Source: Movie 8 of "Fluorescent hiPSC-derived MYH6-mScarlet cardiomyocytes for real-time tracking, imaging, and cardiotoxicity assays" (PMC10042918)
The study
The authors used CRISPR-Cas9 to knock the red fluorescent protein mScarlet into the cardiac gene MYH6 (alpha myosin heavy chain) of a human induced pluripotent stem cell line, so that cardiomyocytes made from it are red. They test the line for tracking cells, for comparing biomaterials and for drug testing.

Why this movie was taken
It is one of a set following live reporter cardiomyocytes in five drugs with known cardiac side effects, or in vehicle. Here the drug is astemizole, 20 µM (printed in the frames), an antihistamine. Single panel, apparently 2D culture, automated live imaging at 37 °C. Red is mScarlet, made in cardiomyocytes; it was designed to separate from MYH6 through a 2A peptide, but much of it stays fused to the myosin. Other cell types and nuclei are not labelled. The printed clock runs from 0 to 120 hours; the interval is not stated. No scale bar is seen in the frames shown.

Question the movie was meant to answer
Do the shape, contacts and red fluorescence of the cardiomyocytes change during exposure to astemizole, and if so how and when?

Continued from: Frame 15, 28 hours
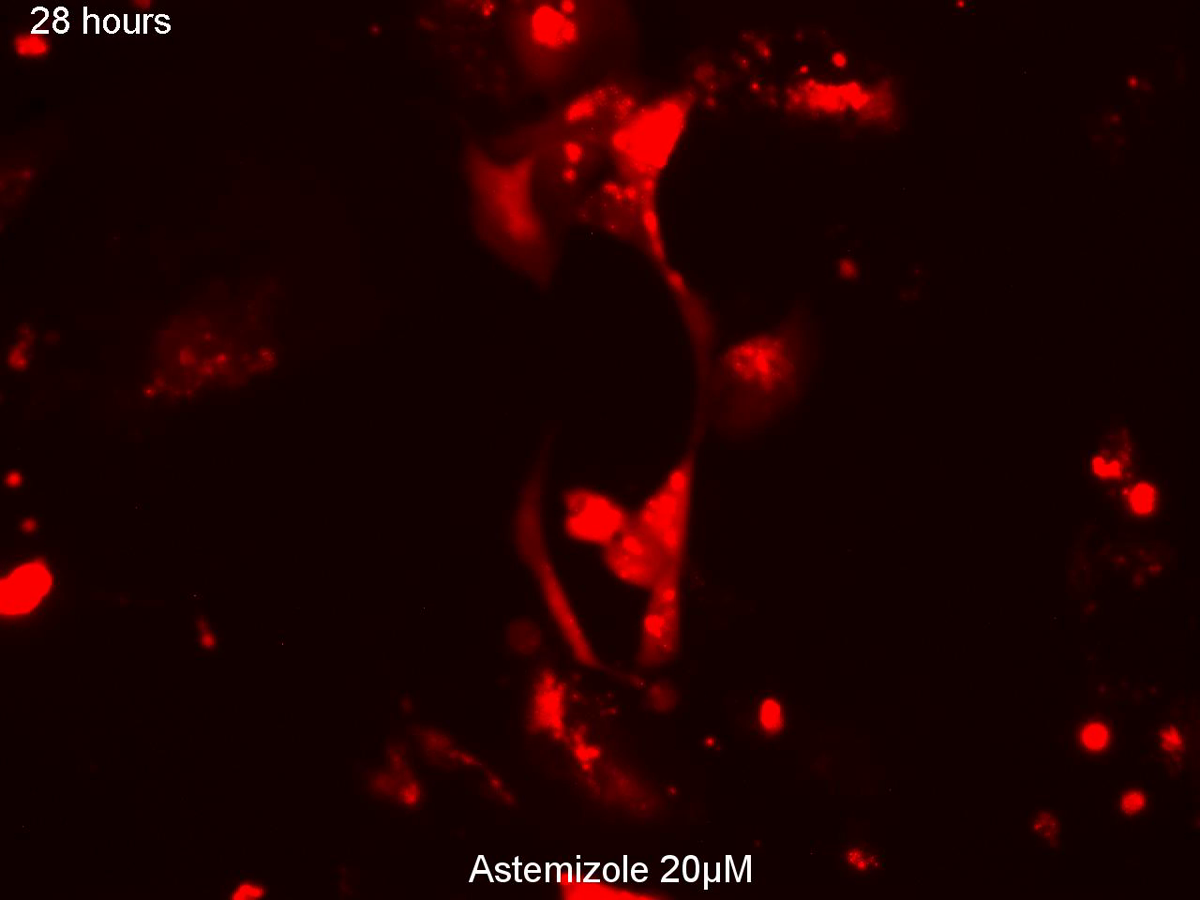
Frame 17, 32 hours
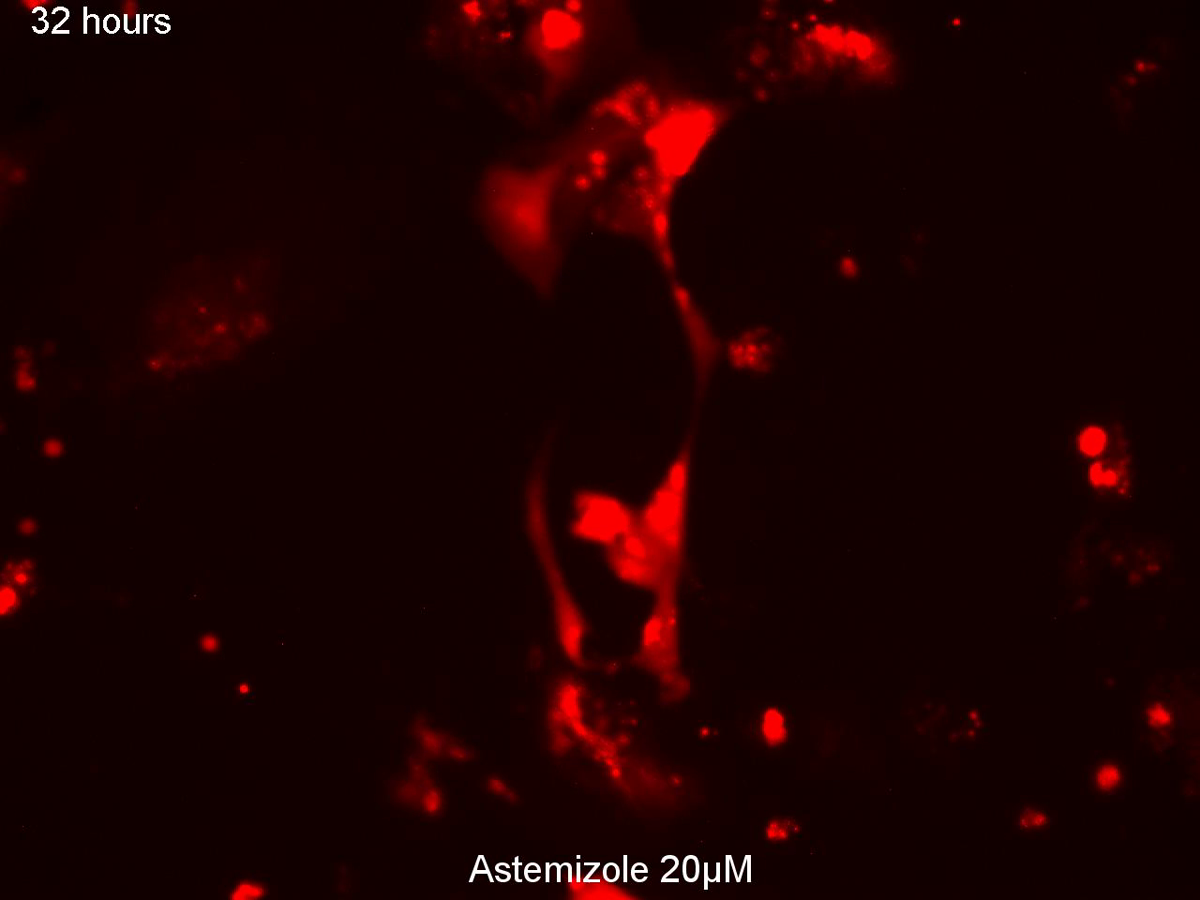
The granular cardiomyocyte beside the chain has lost its spread body, the clearest sign yet of injury to a single cell. Its broad, faint mScarlet signal is gone, leaving a tight cluster of puncta, and about 70% of its displayed signal disappears within four hours. Simple rounding should concentrate the soluble reporter and brighten the cell, but it does not brighten, so membrane rupture with leakage of free mScarlet, sparing vesicles or aggregates, is plausible. Detachment with shedding could look similar. The neighbouring spindle segment now forms a small point toward it, as if a tether remained, supporting the lateral attachment suggested earlier.

The chain itself holds: the wedge-shaped cell shifts up and outward, while its beaded tail still meets the spindle segment. The curved spindle cell gathers bulk in its lower end, and the process beneath the cluster reaches the small body below it.

At the left edge, the collapsed mass is replaced by smaller granular bodies, so it has fragmented or left the field. Injury remains patchy, yet the labelled area is already 18% below its start, against 6% in the vehicle field, a first hint that the drug contributes.

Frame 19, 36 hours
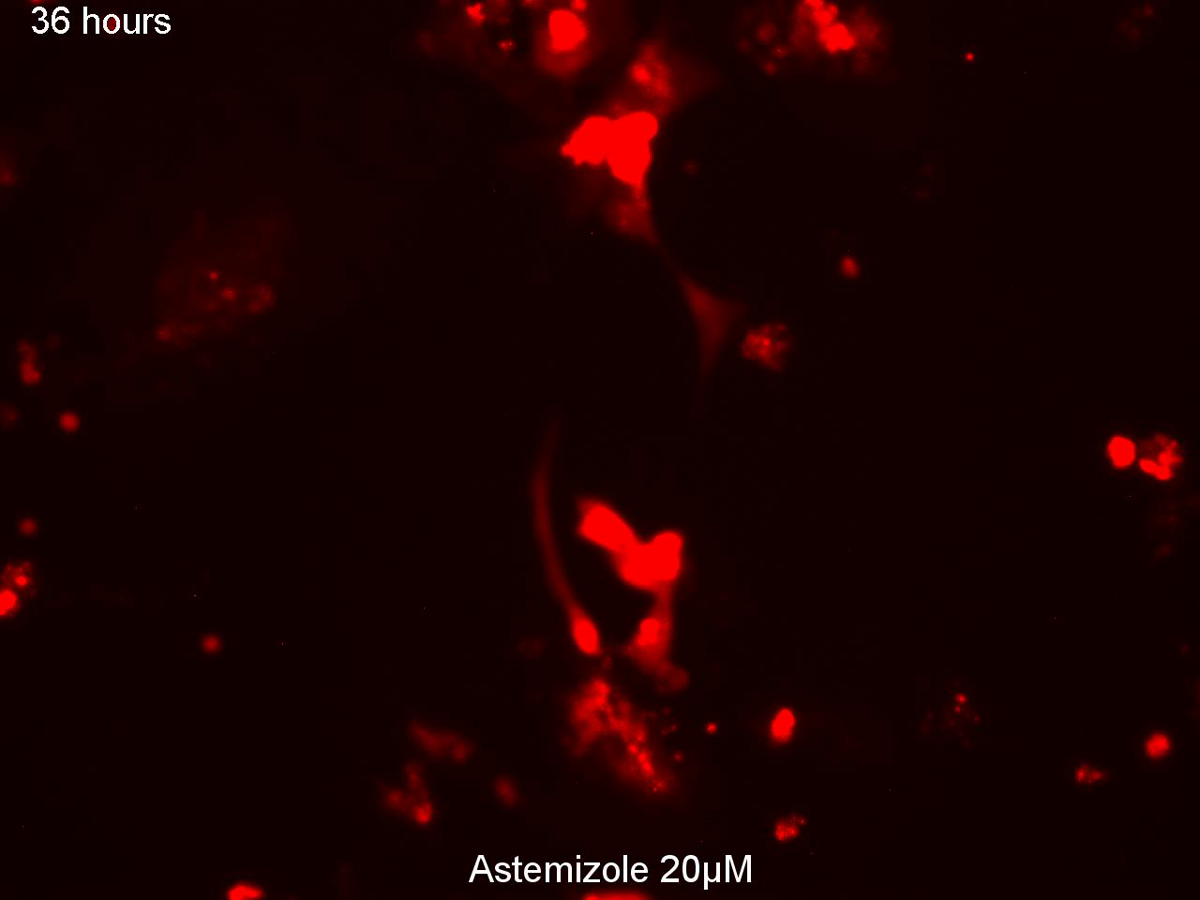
The main chain of cardiomyocytes has snapped, and the cells on both sides have contracted into compact masses. The link between the spindle segment and the central cluster is gone. The cluster's stretched upper corner has recoiled into a rounded lobe, while the spindle segment ends in a fading tip, held above by only a thin thread. This recoil supports the earlier idea that the path carried actomyosin load.

Around the wedge-shaped cell, the broad, dim cell to its left is no longer spread, and a strongly labelled, lobed mass occupies the space between them. The two have probably been drawn together, though the dim cell could have detached. The compact masses are more intensely labelled, as expected if intact cells thicken and concentrate mScarlet, unlike the granular cell that seemed to leak. The curved spindle cell also gathers into an oval lower end.

Whether the link or the cells' adhesions failed first is unresolved. Collapse now involves several cells and the labelled area is down 36%, while the vehicle field has lost 7% and its cells stay spread, so drug injury is now the likelier explanation, with one field each.

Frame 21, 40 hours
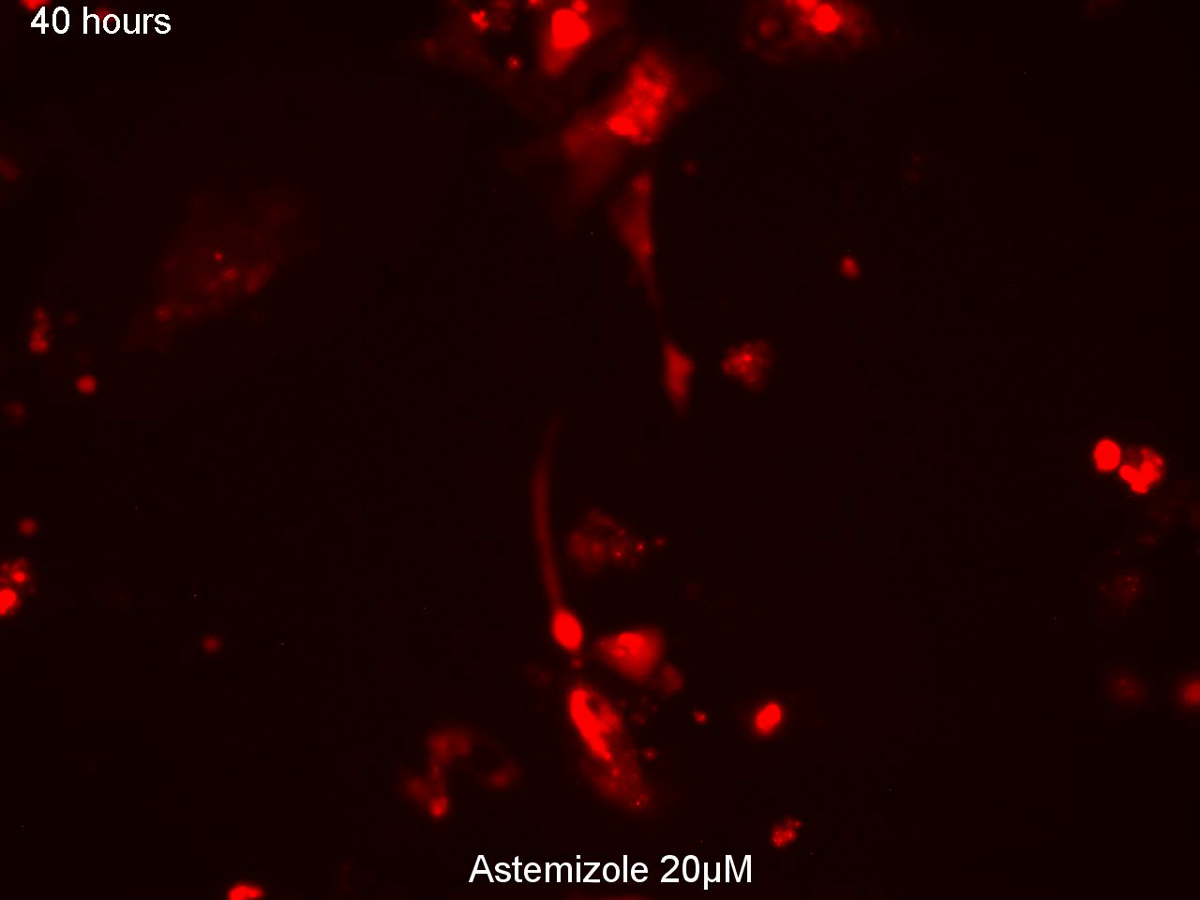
The central cluster, which contracted after the chain snapped, has now lost most of its mScarlet, so compaction there looks like a step toward death rather than a stable rounded state. Its intense mass is gone, leaving a faint granular patch with a few puncta. Membrane rupture would release the soluble reporter and spare vesicles or aggregates, as suspected in the granular cell at 32 hours; detachment leaving a torn remnant is the alternative.

The strongly labelled mass at the wedge-shaped cell's position is also gone, but its loss is less complete. A faint spread area now shows there, while the granular cell just above brightens, so some of the mass may have merged with or moved onto it.

Other cells persist. The spindle segment keeps its thread but draws its fading tip and side point into a compact end. The process below the cluster, freed above, shortens into a triangle. The lower granular cell narrows and brightens around a dark oval, probably a vacuole or the nucleus. The labelled area has fallen by 46%, against 2% in the vehicle field, so astemizole is the probable cause, although the mode of death is not shown.

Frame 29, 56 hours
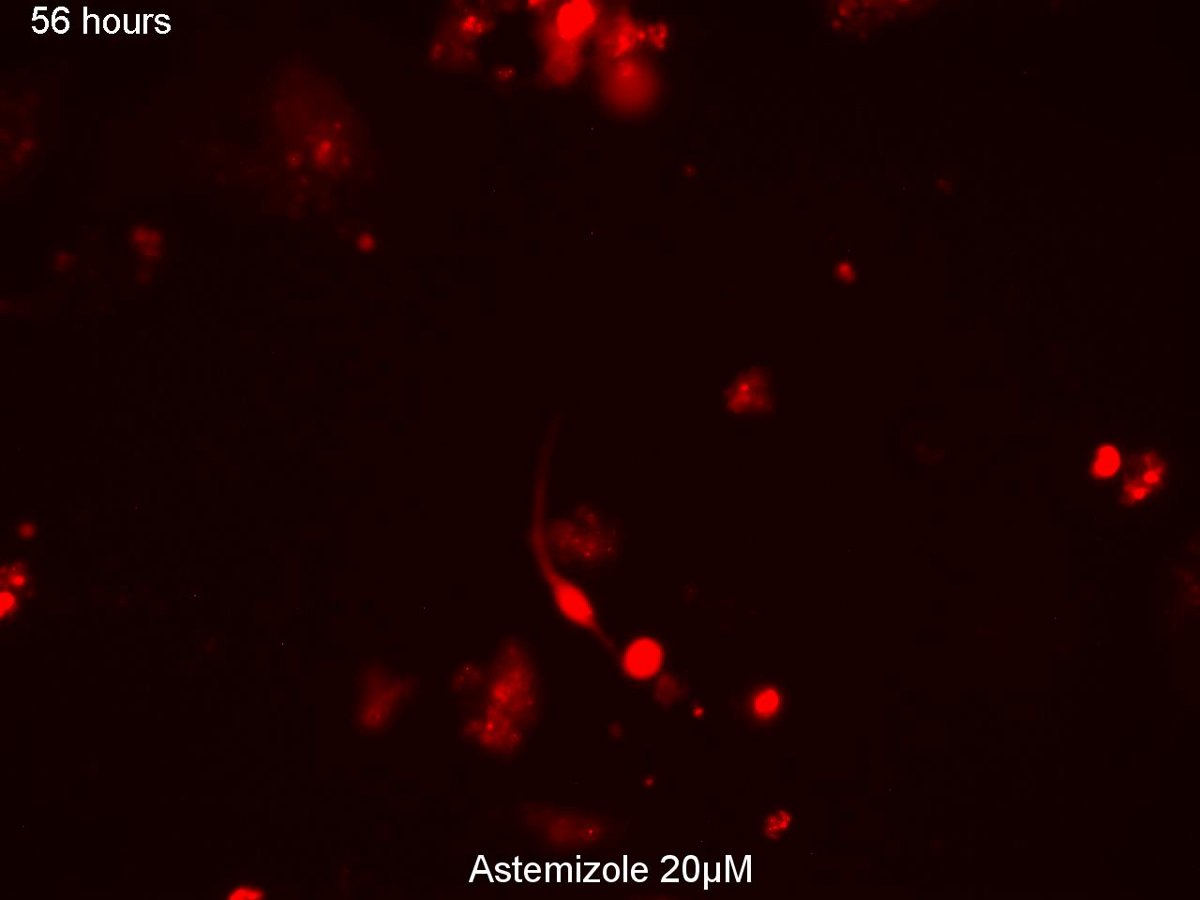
The remaining attached cardiomyocytes round up or lose reporter, mostly by 48 hours; afterwards the survivors change little. By 44 hours the spindle segment has let go of its lower anchor and recoiled into a ball beneath the upper granular cell, which loses its own spread area by 48 hours. The triangular cell rounds into a sphere by 44 hours and keeps strong, nearly constant mScarlet through 56, so its membrane is probably still intact. This qualifies the 40-hour reading: compaction does not always lead quickly to reporter loss.

The lower granular cell takes another course. It broadens into a mass of puncta at 44 hours, then by 48 dims by about a third and breaks into clusters, consistent with membrane rupture that spares vesicles or aggregates, though detachment could contribute.

The curved spindle cell stays elongated and now sends a fine strand to the sphere, so some adhesion endures. At upper left, a dim granular cell keeps its spread form and relocates, by its own motility or carried by unlabelled neighbours. Injury remains uneven, but the labelled area is down 60% against 9% in the vehicle field, where cells stay spread apart from one at the side that compacts. That difference favours a drug effect.

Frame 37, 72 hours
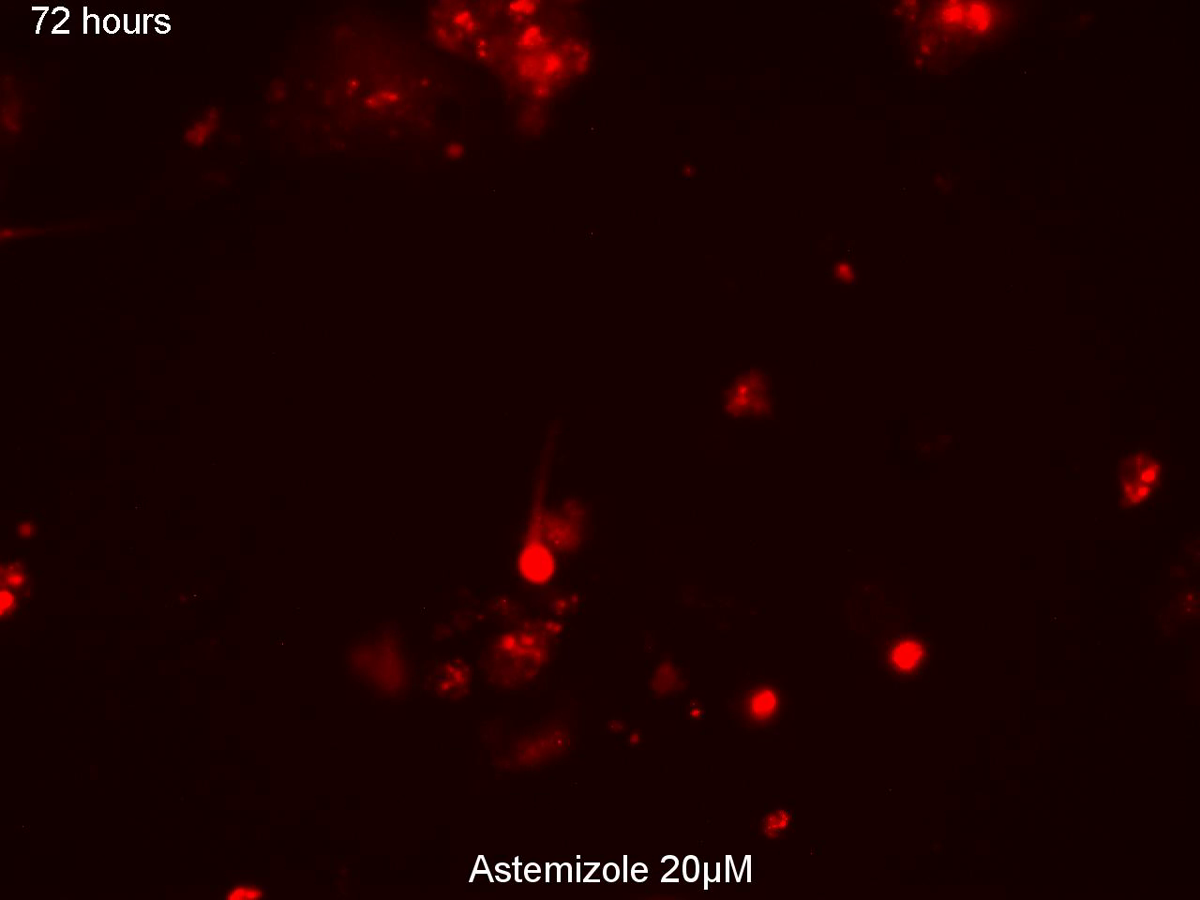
The last elongated cardiomyocyte of the chain has now rounded up. By 60 hours its lower strand releases, leaving a small granular fragment, and its body recoils into a ball; the sphere it had reached is gone from that spot, so it has detached or ruptured. The ball's upper tail stays attached, and intense mScarlet through 72 hours suggests a mostly intact membrane, so the adhesion seen at 56 hours did not last. One strongly labelled rounded body wanders between positions to the right. It is probably the cell that left its granular partner farther right, because it has that cell's size and signal and first appears beside it, whereas the lost sphere was larger.

In the top cluster, a compact, intensely labelled mass persists to 68 hours, then by 72 breaks into smaller lobes and puncta. The reporter is spread out more than lost, so loss of cohesion fits best, with partial rupture or a focus change also possible.

The lower granular mass splits by 64 hours, and its pieces move while nearby compact bodies stay fixed. Transport, perhaps after engulfment, by unlabelled cells could explain this. The spread upper-left cell persists, and a thin process reaches in from the left edge, so loss remains uneven.

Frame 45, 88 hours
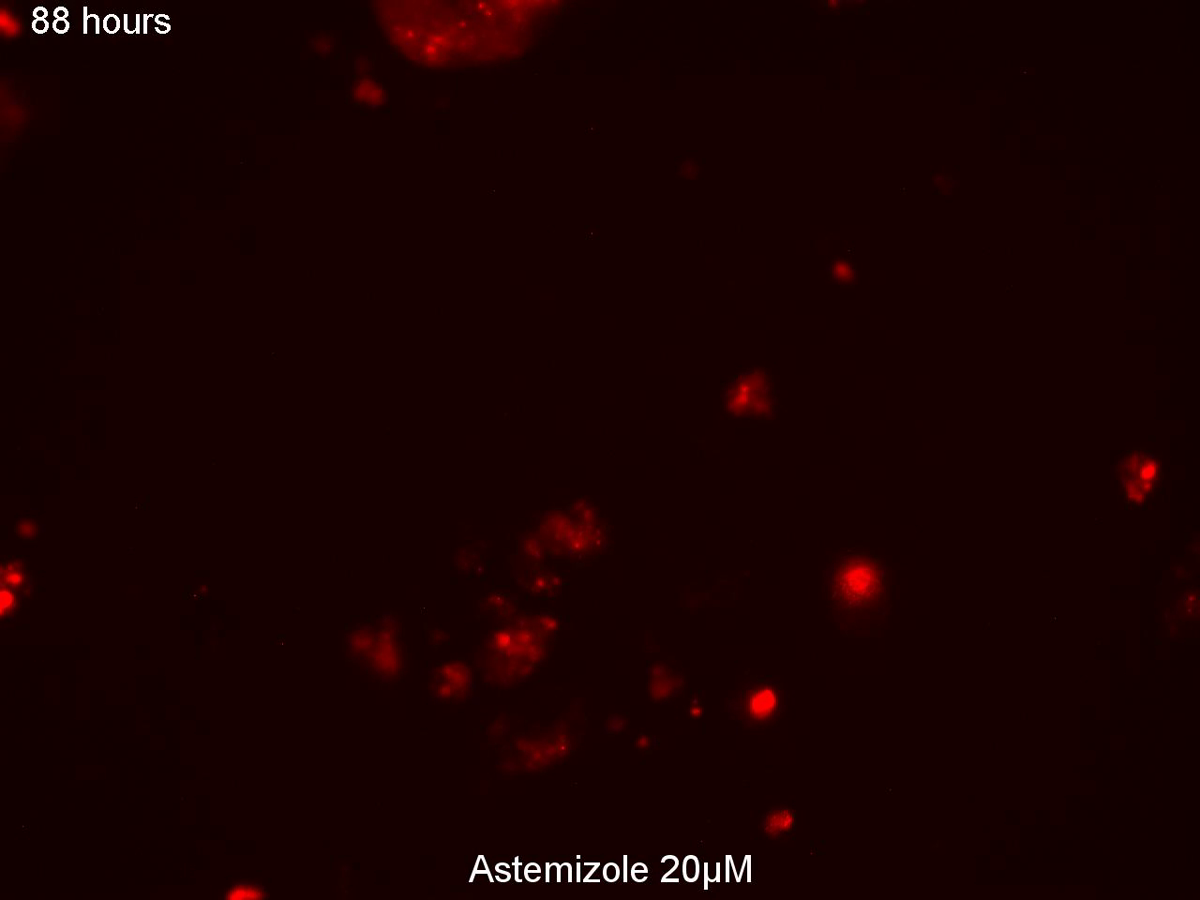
The last tethered cardiomyocyte of the chain loses its final anchorage and then disappears. From 72 to 84 hours its ball keeps intense mScarlet, so its membrane is probably still mostly intact, while its upper tail shortens as that adhesion gives way. By 88 hours both ball and tail are gone, leaving only granular material beside and below the spot. Loss between two images four hours apart fits detachment or rupture.

At the top, the spread granular cell and the neighbouring cluster draw together by 80 hours; a smooth-edged, more evenly labelled mass, partly out of view, occupies the site by 84. Actomyosin contraction, perhaps including unlabelled cells, could pull them into a cohesive aggregate. A small body follows, possibly tethered. The spread cell is therefore no longer an exception.

The wandering rounded cell dims and broadens at 80 hours but regains intensity by 84, and its summed signal hardly changes. Lifting out of focus or reversible flattening therefore fits better than rupture. Most granular remnants stay put, as expected of inert debris. The labelled area is down 73%, against 5% in the vehicle field, where spread cells remain, so this end of attachment is probably drug-related.

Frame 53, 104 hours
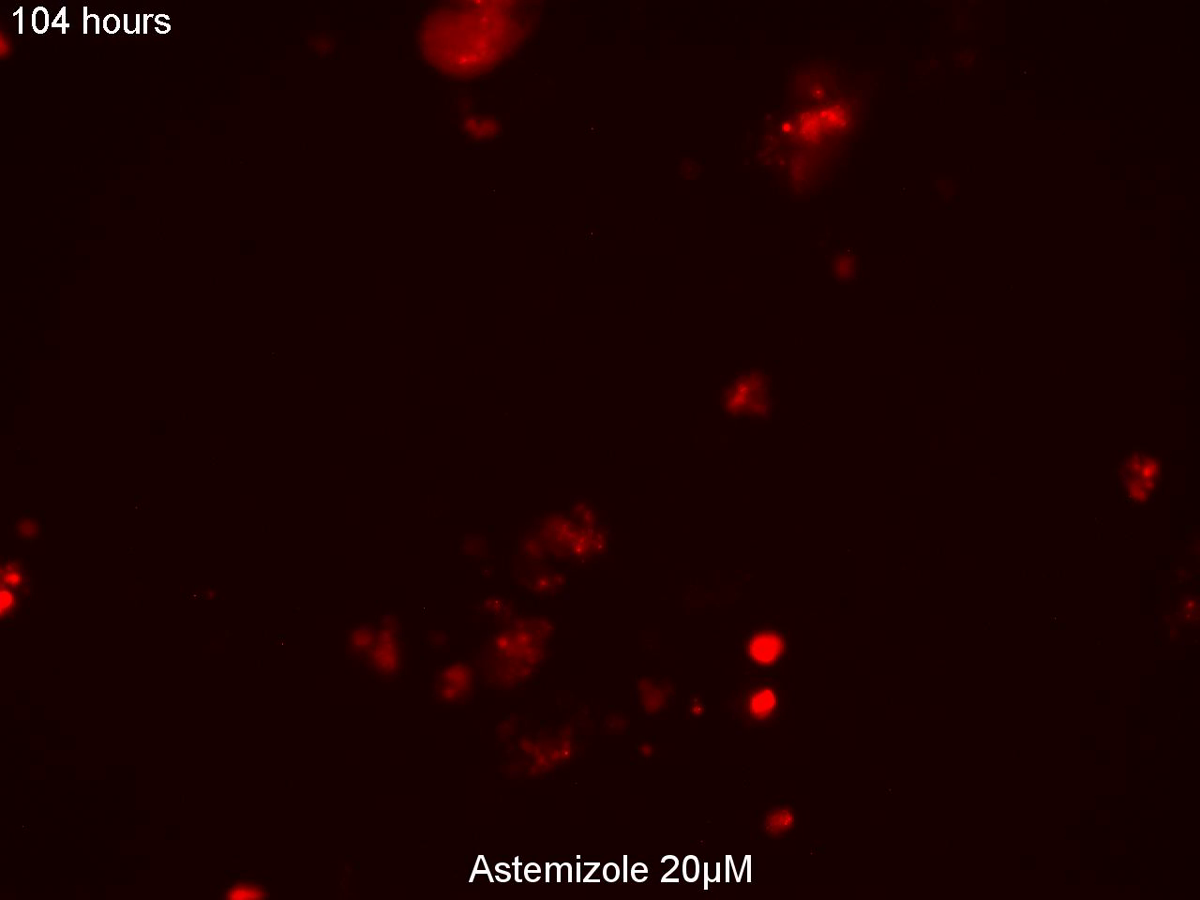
The surviving labelled material is now mostly compact bodies and aggregates, and what still moves does so without any cell visibly respreading. The wandering rounded cardiomyocyte drifts down by 92 hours, then moves beside a fixed bright body by 96 and stays there to 104. Its halo disappears as it stops, so it probably settled back into focus, supporting a loosely held cell rather than a ruptured one. Retained mScarlet suggests a largely intact membrane, but neither contact nor viability is proven.

The cohesive mass at the top narrows while the small body beneath follows its lower end, strengthening the case for a tether; contraction or drift partly out of view could explain the narrowing. A second aggregate enters from the top by 92 hours, moves in by 96, then lingers. Its bright core, puncta and dim skirt suggest a multicellular clump, drifting or pulled by unseen attachments.

The granular remnants barely change, as expected of debris. The aggregate's arrival adds reporter without cardiomyocyte recovery, so total mScarlet would misjudge survival here.

